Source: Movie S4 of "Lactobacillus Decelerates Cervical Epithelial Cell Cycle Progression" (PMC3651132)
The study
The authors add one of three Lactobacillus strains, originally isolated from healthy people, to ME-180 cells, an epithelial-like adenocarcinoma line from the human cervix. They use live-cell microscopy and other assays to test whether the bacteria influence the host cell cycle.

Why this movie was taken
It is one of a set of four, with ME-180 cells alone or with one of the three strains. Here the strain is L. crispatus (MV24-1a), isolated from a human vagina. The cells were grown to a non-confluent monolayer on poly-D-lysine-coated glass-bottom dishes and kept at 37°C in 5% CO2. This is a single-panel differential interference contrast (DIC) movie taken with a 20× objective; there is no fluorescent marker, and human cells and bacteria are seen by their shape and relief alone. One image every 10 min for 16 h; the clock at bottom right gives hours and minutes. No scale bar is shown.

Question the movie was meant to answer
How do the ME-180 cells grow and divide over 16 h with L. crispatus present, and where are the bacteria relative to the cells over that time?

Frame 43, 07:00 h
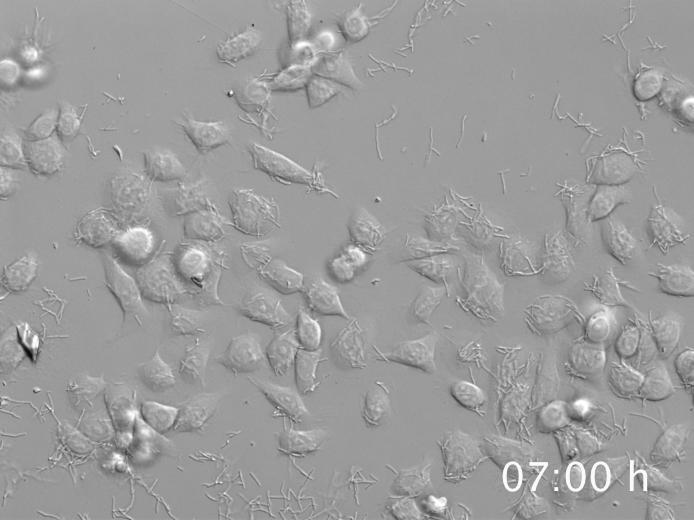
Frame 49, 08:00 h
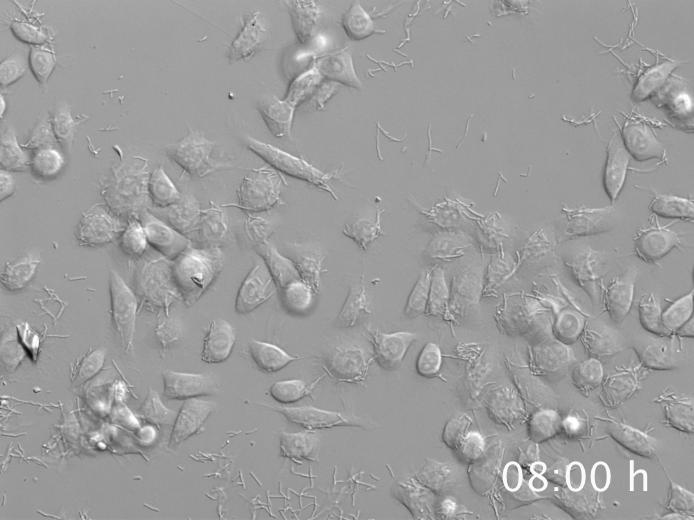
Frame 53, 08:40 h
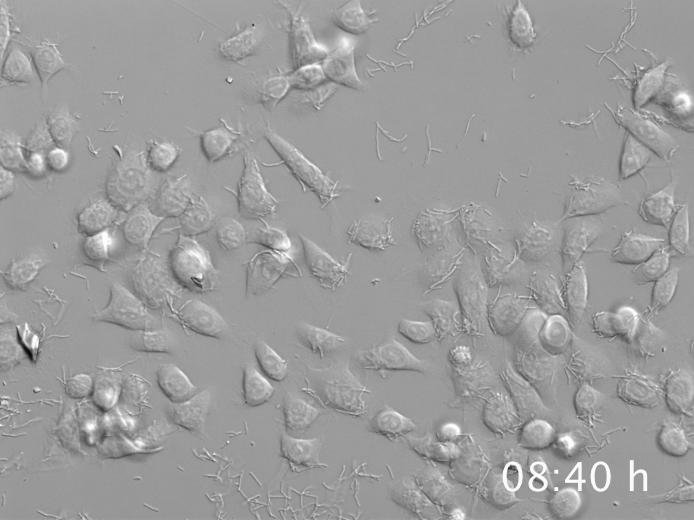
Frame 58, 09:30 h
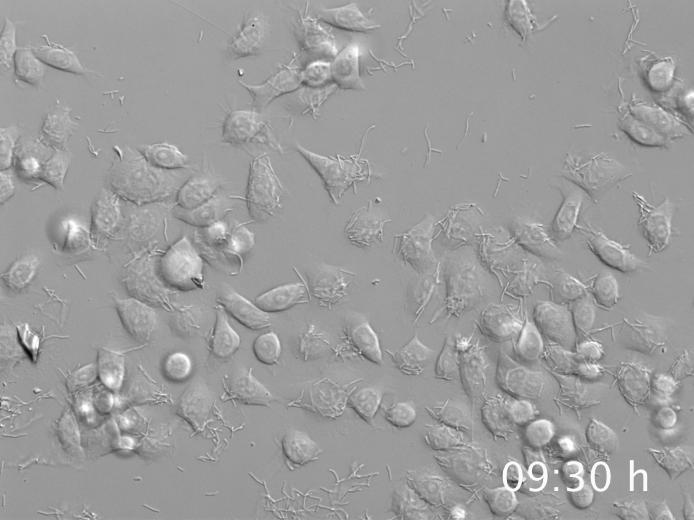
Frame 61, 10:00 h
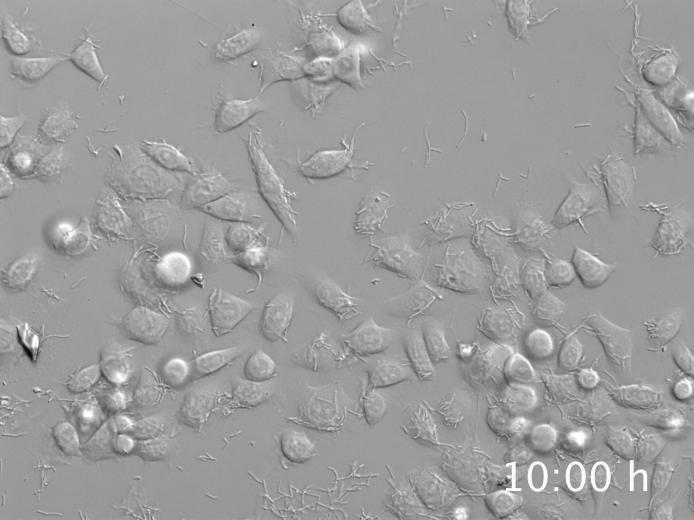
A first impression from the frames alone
Neighbouring cells carry very different bacterial loads, and many dividing cells come from the smooth class. Smooth, taller cells with almost no visible rods lie directly beside flat, densely coated cells for hours. Many cells followed into mitosis were smooth before rounding, although some coated cells also divide. Bare cells may be recent products of division with fresh surface, may have different receptors, or may cycle more; alternatively, coated cells may be slowed or mitotic rounding may shed rods. Rods are also easier to see on flat cells, which could bias the impression.

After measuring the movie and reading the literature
Neighbouring cells differ in visible bacterial coat
Neighbouring cervical cells show very different numbers of visible bacteria; most of the dividing cells that could be scored about an hour earlier carried some bacteria (8 of 11), so a specially dividing bare class is not shown, though this small sample cannot rule one out.

Chains of L. crispatus rods lie on ME-180 cells and on the glass. The first reader saw bare and coated cells as neighbours and thought many dividing cells came from the bare kind. The test this needs, division probability by class with independent blind scoring, was not run; mine was backward from divisions and only partly blind.

The unequal coating is there. Of 52 scorable random points, 15 were smooth, 20 had a few rods and 17 were coated. In a few examples the state lasted two hours or more, and one flat cell was nearly bare beside rods, so visibility is not the whole story.

The link with division is weaker. Of 11 cells scored 40-60 minutes before rounding, 3 were smooth, much like random cells (mean class 1.00 against 1.04, P=0.89). At 10 minutes, 11 of 15 were smooth (P=0.0025). That contrast must not be read as a general loss of rods: 5 of the 11 had no early score, and in the 10 cells scored at both times only 3 lost rods (D3, D4, D13) while 7 did not change. By eye, D2 and D14 went smooth at rounding itself, D15 only partly, and D1 kept its tuft.

A likely contributor is shape. Relief falls from smooth to coated cells (12.8 to 8.2, rho -0.60), though the scorer could see shape. A thickening cell may put rods on steep, out-of-focus surfaces. D2 and D14 leave no rods on the vacated glass, and D6 daughters show many rods soon after spreading. Against this, several spheres look clean, D4 has a faint streak on the glass beside it, the D7, D14 and D16 daughters stay smooth or lightly coated, and spiky spheres occur without bacteria too. Hiding, shedding and recapture are untested.

None of the other three movies could test the claim: one has no bacteria, the others mostly carpet the glass or form clumps.

The paper counts divisions over the population, finds no net L. crispatus effect (55% against 56%) and a rise at 7-11 h. Fig. 1C shows this field; load per cell and rods at mitosis are not discussed. The nearest opened work is Listeria preferring G2/M cells, a different process.

So uneven coating is real, a higher division rate of bare cells is neither shown nor excluded, and visibility is at least part of the impression. Fluorescent rods imaged in depth, with many more cells scored early, would decide it.

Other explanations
(a) Bare cells cycle more, or coated cells are slowed: predicts barer cells well before rounding. 3 of 11 dividing against 15 of 52 random were smooth; no sign of it, but n=11 cannot exclude a moderate bias, and 5 late-smooth cells lack early scores. Forward division probability by class was not measured. The paper finds no net slowing by L. crispatus (55% vs 56%). About 20%. 
(b) Shedding at rounding into the medium: fits the clean spheres; not tested. Fast return on D6 daughters speaks against complete loss in that one division. About 30% as a contributor. 
(c) Fresh surface on new daughters: D12 daughters bare at f74, coated by f80; the bare D7 and D14 daughters also fit. Hiding predicts the D12 sequence too. Possible contributor. 
(d) Lasting receptor or glycan differences, or contact history: could explain r36/r52, r53 and r63; untestable in DIC. 
(e) Pure optical illusion with equal loads: against, flat bare r63 and lasting coated cells. About 10%.

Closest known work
PMC7354435 (opened, passages), nearest: Listeria preferentially infects G2/M epithelial cells; same idea that host cell-cycle stage matters, but it concerns intracellular invasion and points the other way from bare pre-mitotic cells. Its Discussion notes Salmonella and Cryptosporidium targeting mitotic cells. 
PMC3662696 (opened, passages): G2-enriched HeLa cells internalise more S. aureus (5.9% vs about 1%); internalisation, not surface load. 
PMC3651132 (opened): the source; population division rates only. 
PMC10165398, PMC13098198, PMC10117878 (search abstracts only): cell rounding; heterogeneous host-bacteria interactions. 
Left as new: only the description of uneven surface L. crispatus coats on neighbouring living cells, with 3 of 10 paired dividing cells losing visible rods in the hour before rounding and two more at rounding. I found no paper following surface lactobacilli through rounding in 7 searches limited to PMC titles and abstracts.

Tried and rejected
My first reading, that dividing cells in general lose visible rods just before rounding, is withdrawn: it compared unpaired groups, and paired scores show 3 of 10. I also called D19 textured early by eye, but its shuffled score was smooth, so it is no longer used as an example. A fine-scale texture score failed as a rod measure because it rises with rounding (D8 4.3 to 9.5 while bare). Automatic bright-blob linking gave hundreds of false tracks and served only to find candidates. D5, D7, D11, D12 could not be traced before rounding; D16 not beyond 20 min; the D13 step at f66-67 and D19 at f77-78 are uncertain. 32 of 84 random points were unscorable. Part of the scoring lies before f43. Not run, with the call limit reached: independent blind rescoring, forward division probability by class, blind daughter scoring and the same scoring in S2 and S3.

